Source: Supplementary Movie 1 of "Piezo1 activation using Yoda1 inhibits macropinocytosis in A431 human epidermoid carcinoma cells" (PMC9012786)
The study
The authors work with A431 human epidermoid carcinoma cells, which carry high levels of the EGF receptor. They study macropinocytosis, the bulk uptake of outside fluid into large vesicles, when it is stimulated by epidermal growth factor (EGF), and test whether opening the calcium-permeable, mechanosensitive channel Piezo1 with the agonist Yoda1 affects it.

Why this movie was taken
It is the EGF-only condition, for comparison with companion movies in which other drugs are added. Live A431 cells at 37 °C received EGF (20 nM) and no Yoda1; filming began immediately after EGF was added. Single panel, differential interference contrast (DIC), grey scale: no fluorescent marker, so the shading shows relief and optical edges, not any particular molecule. 60× oil objective; one frame every 10 s, 61 frames; printed clock (min:s) from 00:00 to 10:00. There are no frames from before EGF. Scale bar 20 µm. Cells were probably serum-starved beforehand, but this is not stated for this movie.

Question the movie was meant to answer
Does the shape or movement of the plasma membrane change after EGF is added, and if so, when and where on the cells?

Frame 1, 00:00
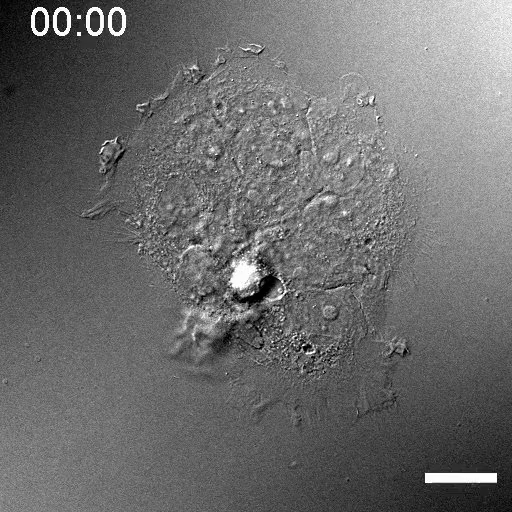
These A431 cells form a small epithelial island, a few cells joined along thin borders, with nucleoli visible in flat nuclei and granular, organelle-rich cytoplasm around them. Their membranes carry unusually many EGF receptors. In other work, growth factor receptors act through Ras and Rac-family GTPases to drive branched actin assembly under the membrane; the resulting sheets stand up as ruffles, and some curl and close into macropinosomes that trap outside fluid. In EGF-treated A431 cells, ruffles still form when PI3-kinase is blocked, whereas closing a cup needs it (PMC4179697), so raising and sealing membrane are separable steps. The experiment asks when and where EGF alone sets this membrane in motion.

At the start, the upper surfaces look quiet: the cell bodies are low and grainy, without broad folds. Apart from a short ridge on the central cell-cell border, membrane relief lies at the island's free margin, where small, separate crumpled folds sit on thin lamella, with fine fibres, probably filopodia or retraction fibres, at the sides. These folds may be basal ruffling or the first seconds of response; without a pre-EGF frame I cannot tell. Round vesicle-like profiles already lie in the cytoplasm of the lowest cell, the right-hand cell and the top cell, so later vesicles cannot be assumed to be new. The tall, strongly refracting body is probably a rounded cell, mitotic or dying, and is a poor guide to the response.

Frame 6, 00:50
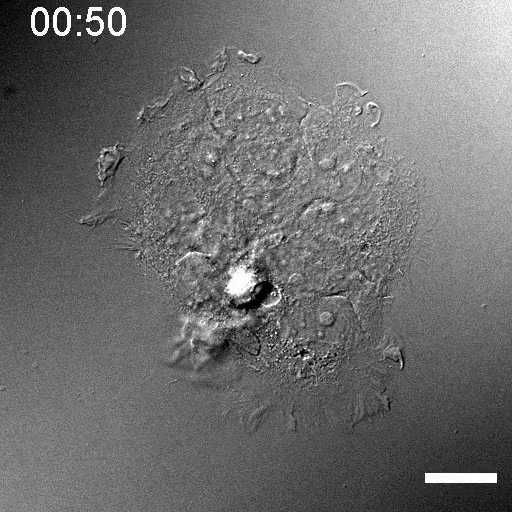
The island's free margin is starting to ruffle more strongly, while its upper surfaces remain quiet. Beside the upper right cell, the thin arc of lamella keeps a faint outline for about half a minute, then by 00:40-00:50 becomes a sharp, raised rim, and the small folds next to it open into a separate hooked sheet. On the lower right edge a crumpled fold reshapes into a smooth, curved sheet from about 00:20-00:30. On the right flank, a fringe of fine fibres fades and by 00:40-00:50 a faint arc of new lamella appears just beyond the granular cytoplasm. The upper left folds lag, and only begin to loosen and open by 00:50.

Such growth within a minute fits EGF receptor signalling through Rac-family GTPases to Arp2/3-driven actin assembly, probably fastest where thin lamella already exists. Basal ruffling that happens to be growing is not excluded, although several separate sites changing together favours a response to EGF.

Cell-cell borders stay in place without comparable folds. No ruffle clearly closes into a macropinosome; the fading vesicle in the lowest cell and the small ring beside the rounded body could reflect a slight focus shift.

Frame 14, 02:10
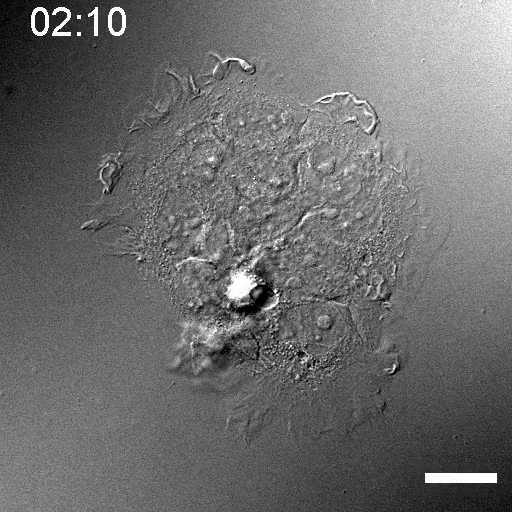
The island's response is spreading from a few isolated folds to much of its free margin, as the cells both raise ruffles and push out thin lamella. On the upper right cell, the arc and hooked sheet join between about 01:20 and 01:40 into one scalloped, double-edged ruffle. The upper left folds fan apart behind a faint new lamellar edge. On the right flank, the thin front that appeared within the first minute advances steadily, by about 5 µm, with curled folds forming behind it, above the lower cell-cell border. This probably reflects Rac- and Arp2/3-driven actin assembly recruiting neighbouring stretches of membrane.

The response is uneven. The lower right sheet shrinks back to a compact curl. The lowest cell raises little membrane, but the middle of its thin lamella creeps outward by 1-3 µm while its nucleolus shifts 1-2 µm toward the island, so spreading need not involve ruffling. Looped ruffles at the left and top could be cups, but none is seen sealing and moving inward.

Cell-cell borders no longer look wholly quiet: from about 01:40 the ridge on the central border sharpens and lengthens. Junctional ruffling or cells thickening there could explain it, although a small focus change may contribute.

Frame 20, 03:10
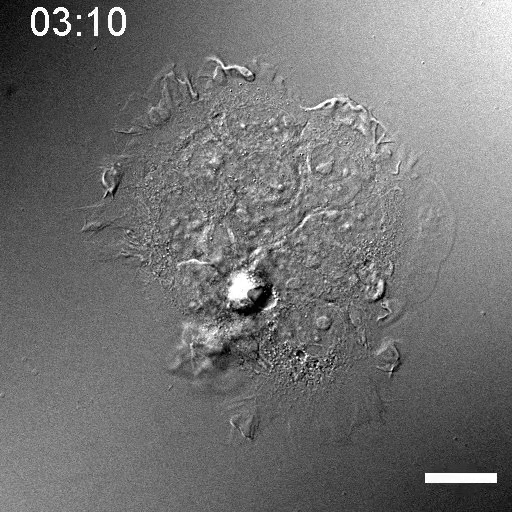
The response is now dividing into two behaviours: one flank keeps spreading as flat lamella, while older ruffles fold back and new ones rise elsewhere. The right flank extends its thin sheet by roughly 2-3 µm and along a longer stretch of border, with slight relief appearing inside it. Actin there is probably polymerising against an adherent front, whereas unattached sheets lift and fall back.

The upper right cell's double-edged ruffle begins collapsing around 02:30-02:40, its two edges drawing together into a crumpled ridge and its outer end breaking into spiky folds. Its membrane may be folding down onto the cell, a route by which macropinosomes can form, but no sealed vesicle separates.

The lowest cell also does both: small folds at its lower left margin gather from about 02:40 into one triangular fold, while the middle of its lamella goes on creeping outward as a thin, flat sheet. The lower right curl reopens into a broader, rumpled sheet. The central ridge persists. The lower cell-cell border and neighbouring nuclear outline fade, possibly from focus drift, so I would not read that as junction loss.

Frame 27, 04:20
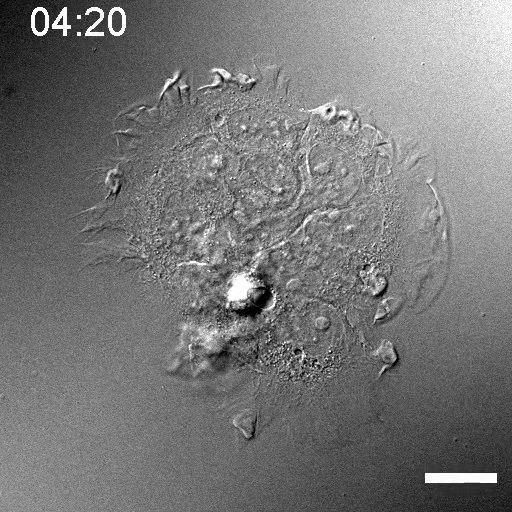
The island's older ruffles are now curling into compact, cup-like folds, the stage at which macropinosomes could form. On the upper right cell, the collapsing ridge thickens from about 03:40, and by 04:00 its membrane surrounds a small pit, with a second looped fold beside it. Both persist to 04:20 but remain at the margin, so they may be open cups or folds seen from above; sealing is not shown. The inner right curl likewise becomes a cluster of rounded profiles, and the lowest cell's triangular fold becomes a smoother pocket.

The right flank changes mode: its lamella stops advancing, and from 04:00 a sharp ridge rises just behind its front, lengthening along the edge by 04:20. Weakening adhesion or continued actin assembly behind a stalled front could lift that membrane.

The upper left folds also stand up more sharply. The lower nuclear outline returns, supporting focus drift as the cause of its earlier fading; the central ridge persists.

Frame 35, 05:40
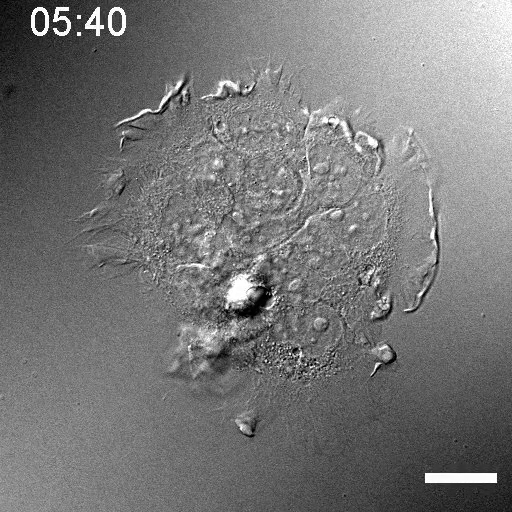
The cells are now folding extended membrane back toward the island, and separate folds are joining into long ridges. On the right flank, the ridge lengthens downward until by 05:40 it runs along most of the edge. The flat lamella beyond it is gone and the margin lies 3-4 µm further in, so this front has probably lost adhesion and rolled up while actin flows rearward. The upper left folds likewise merge into one continuous ruffle by 05:30-05:40.

On the upper right cell, the pit first opens into a smooth ring at 05:00-05:20, then narrows by 05:30-05:40 to a round profile about 2-2.5 µm across, lying 2-3 µm further inward, while a thin, spiky lamella appears ahead of it. A second loop rounds up from 04:50, then thickens. These are the best candidates yet for closing macropinocytic cups, but neither detaches into the cytoplasm.

The inner right cluster, left-side ruffle and lowest cell's pocket subside without an obvious new vesicle; the dark round profile beside the inner right cluster was already there at the start. The border between the upper cells sharpens toward the free margin, suggesting junctional membrane is also rising, though focus may contribute.

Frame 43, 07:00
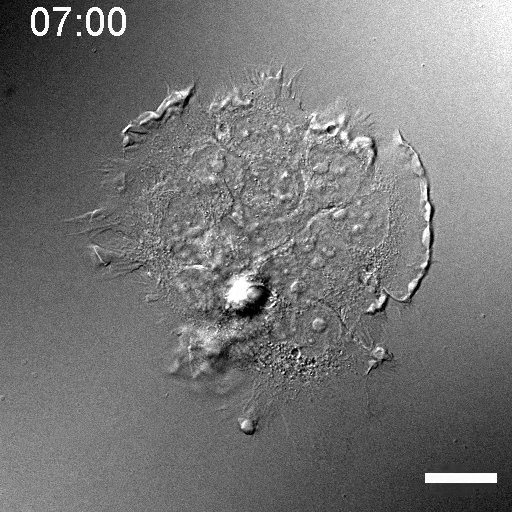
The cells are now compacting their ruffles, and one cup gives the strongest sign yet of trapped fluid. In the upper right cell, the narrowed pit keeps its round outline, 2-2.5 µm across, and moves about 2.5 µm farther inward; around 06:20-06:30 its outline turns sharp and stays so to 07:00. Its shading is opposite to that of the nucleoli, as expected for watery fluid within denser cytoplasm. It is probably a newly formed macropinosome, though it stays within the ruffle and a deep open cup is not excluded. The neighbouring loop collapses into a thick fold as fine spikes extend ahead.

On the right flank, the ridge reaches the upper edge, hooks inward at its lower end and retreats another 1-2 µm. It becomes beaded with swellings, perhaps pockets where the rolled sheet folds onto itself. The upper left ruffle also moves inward and doubles over, while the top ruffle subsides.

Ruffling is not over everywhere. On the left flank, a thin sheet that has spread between the fibres lifts its edge from about 06:20 into a new upright, triangular fold, several minutes after the first ruffles. The lowest cell's flat lamella also keeps creeping outward.

The junctional ridges soften, either because the membrane settles or through a focus change.

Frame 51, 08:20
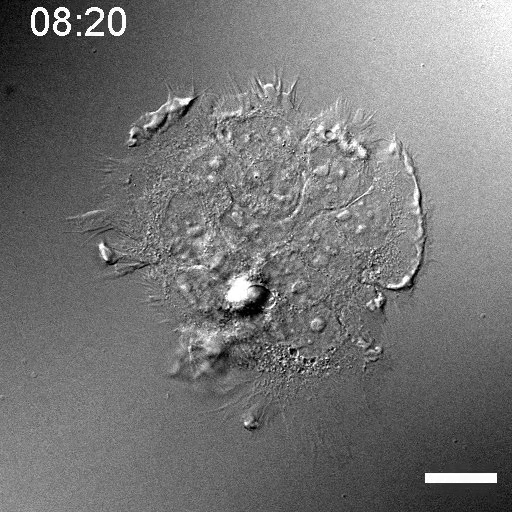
The cells are drawing their ruffled membrane farther inward, and the candidate macropinosome is outlasting the ruffle around it. In the upper right cell, the round profile stays smooth while neighbouring folds shrink into separate lumps, and it shifts about 1-1.5 µm inward with them. Having kept its size for well over two minutes, it is more convincing as a fluid-filled vesicle, although its separation from the surface is still unseen. Ahead of it, the spiky margin persists, and at the top of the island arcs of membrane bridge the fine spikes, probably fresh actin-driven protrusion between filopodia.

The right flank pulls in another 2 µm or so. Its beads flatten into a narrower, smoother ridge without leaving clear vesicles, so most were probably transient folds. The upper left ruffle thickens into a lumpy roll, and the lower right curl collapses. The left flank runs later: its new triangular fold curls over and by 08:00-08:20 has become a thick, compact body at the end of a strand, so the cells do not pass through the cycle in step.

Several dark round profiles sharpen in the lowest cell's granular region, and the central border becomes crisper toward the right flank; focus drift could explain both, so I would not count new uptake there.

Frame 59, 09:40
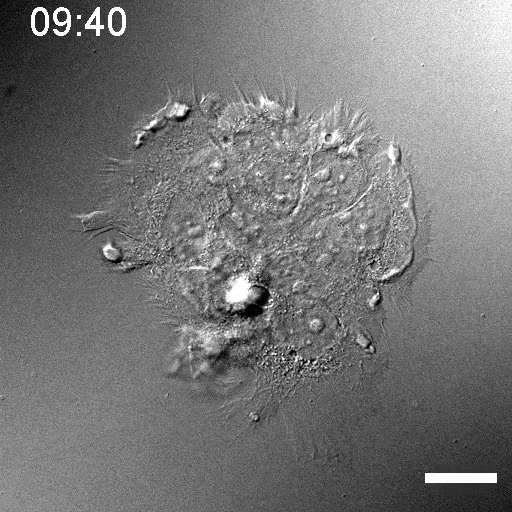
The cells are now dismantling their first set of ruffles while building thin new edge in the same places. On the right flank, the ridge retreats another 3 µm or so and thins to a faint line, with organelle granules close behind it and fine fibres, probably retraction fibres or new lamella, left outside. The upper left roll shrinks into separate lumps, and the lower folds round up into small knobs, as expected if their actin is disassembling or contracting. On the left flank, the late fold rounds into a compact, ring-like body by about 09:00 and stays at the margin. It could be a closed cup or only a tightly folded ruffle; its shading does not show which.

In the upper right cell, the candidate macropinosome keeps its size and moves about 1 µm further inward while the folds beside it dwindle, and a fan of spiky lamella spreads ahead. Nearly four minutes' persistence favours a sealed vesicle, though it remains close to the margin. In the top cell, a vacuole that was already present at the start darkens and looks smaller, probably with focus, so it is not evidence of uptake. The arcs above it give way to fringed lamella with a new ruffle, so protrusion has not stopped, only changed site and form.

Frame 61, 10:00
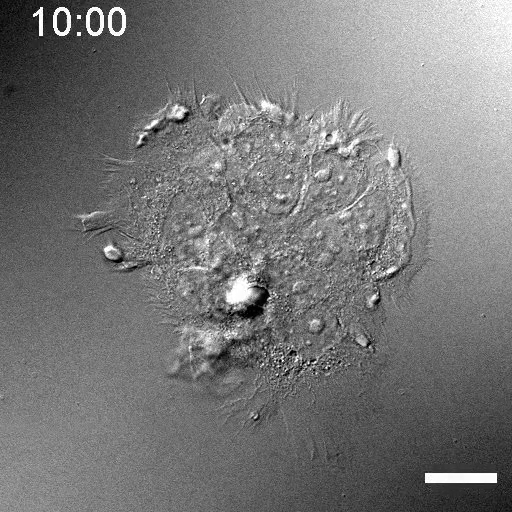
The island ends the movie still slowly pulling in its old ruffles while its upper edge stays active; little else changes in these 20 seconds. The right flank's ridge creeps inward by less than 1 µm and its lower hook shrinks a little, as expected if its actin is still being disassembled or contracted. The upper right cell keeps its fan of spiky lamella, and its candidate macropinosome remains round and in place after about four minutes, so a sealed vesicle is likely but unproven. The left flank's compact body also persists at the margin, and the top cell's old vacuole stays blurred. Sharper nuclear outlines in the upper cells probably reflect focus.

Over ten minutes, then, these cells ruffled mainly at their free margins, from within the first minute, then folded and retracted much of that membrane at different times in different places, while the lowest cell's thin lamella crept outward by 7-9 µm with little ruffling at its front. The timing fits EGF signalling, but without a pre-EGF frame the movie alone cannot prove it. Ruffling far exceeded visible vesicle formation, so most folds probably collapsed without trapping fluid in large vesicles.

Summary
These A431 cells most likely respond as EGF-bound receptors signal through Ras and Rac-family GTPases to branched actin, which raises membrane into ruffles; in A431 cells PI3-kinase is needed for closing cups rather than for ruffling (PMC4179697). None of these molecules is labelled. The island starts with small marginal folds (00:00), and several separate sites enlarge by 00:50. By 02:10 much of the free margin ruffles, and the right flank has spread about 5 µm as thin lamella. From about 04:00 that lamella stalls and rises into a ridge, which runs along most of the edge by 05:40, while other folds curl into cups. The cells then draw membrane inward: the flank retreats 7-8 µm between 05:40 and 10:00 and leaves fine fibres outside, as the upper left ruffle compacts into lumps. In the upper right cell, a pit seen from 04:00 narrows by 05:30-05:40 to a round profile 2-2.5 µm across that persists to the end, probably a macropinosome. Activity is not synchronous: a left-flank fold rises only at about 06:20 and rounds up by 09:00, the lowest cell's flat lamella creeps outward throughout, and the upper margin stays active.

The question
Partly answered. The plasma membrane clearly changes shape: growth shows within the first minute (00:00 to 00:50), is widespread by 02:10, forms long ridges by 05:40, and has largely folded or retracted by 08:20-10:00. It happens mainly at free margins, most strongly at the upper right, upper left and right flank. Strong relief near the island's edge roughly doubles between 00:00 and 07:00. In the companion movie with EGF plus Yoda1, handled the same way, this measure does not rise and only small folds appear, so handling or filming alone is an unlikely cause. Upper cell surfaces stay mostly flat, and the junctional ridges, which sharpen from 01:40, soften near 07:00 and sharpen again from about 08:00, may partly reflect focus. Without pre-EGF frames or a control lacking EGF, the movie cannot show that EGF caused this, and some folds predate 00:10. One island cannot establish typical timing. Macropinosome sealing is not shown.

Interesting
First, the right flank switches from spreading to rolling up and retracting, while the lowest cell's lamella, in the same island, keeps advancing 7-9 µm with little ruffling at its front. Adhesion may fail locally, or myosin contraction may overtake protrusion. I am confident of the sequence, not the mechanism. Imaging paxillin and actin, with and without a ROCK inhibitor, would test it.

Second, fine spikes fringe the upper margins where ruffles collapsed (05:40-10:00). Many lie within ground the cells earlier covered, so they could be retraction fibres rather than new filopodia. I am unsure; tracking tips with labelled actin would separate tip growth from cell-body withdrawal.

Third, abundant ruffling yields one convincing vesicle candidate, which moves about 5 µm inward between 05:50 and 10:00, largely together with the collapsing ruffle, and stays near the margin. The dark profiles in the top and right-hand cells were present at 00:00 and are not new uptake; the rounded body on the left flank is a weak second candidate. Most folds may collapse without sealing, or vesicles may be too small for DIC. My confidence is moderate; fluorescent dextran added with EGF, then washed out, would identify sealed vesicles.

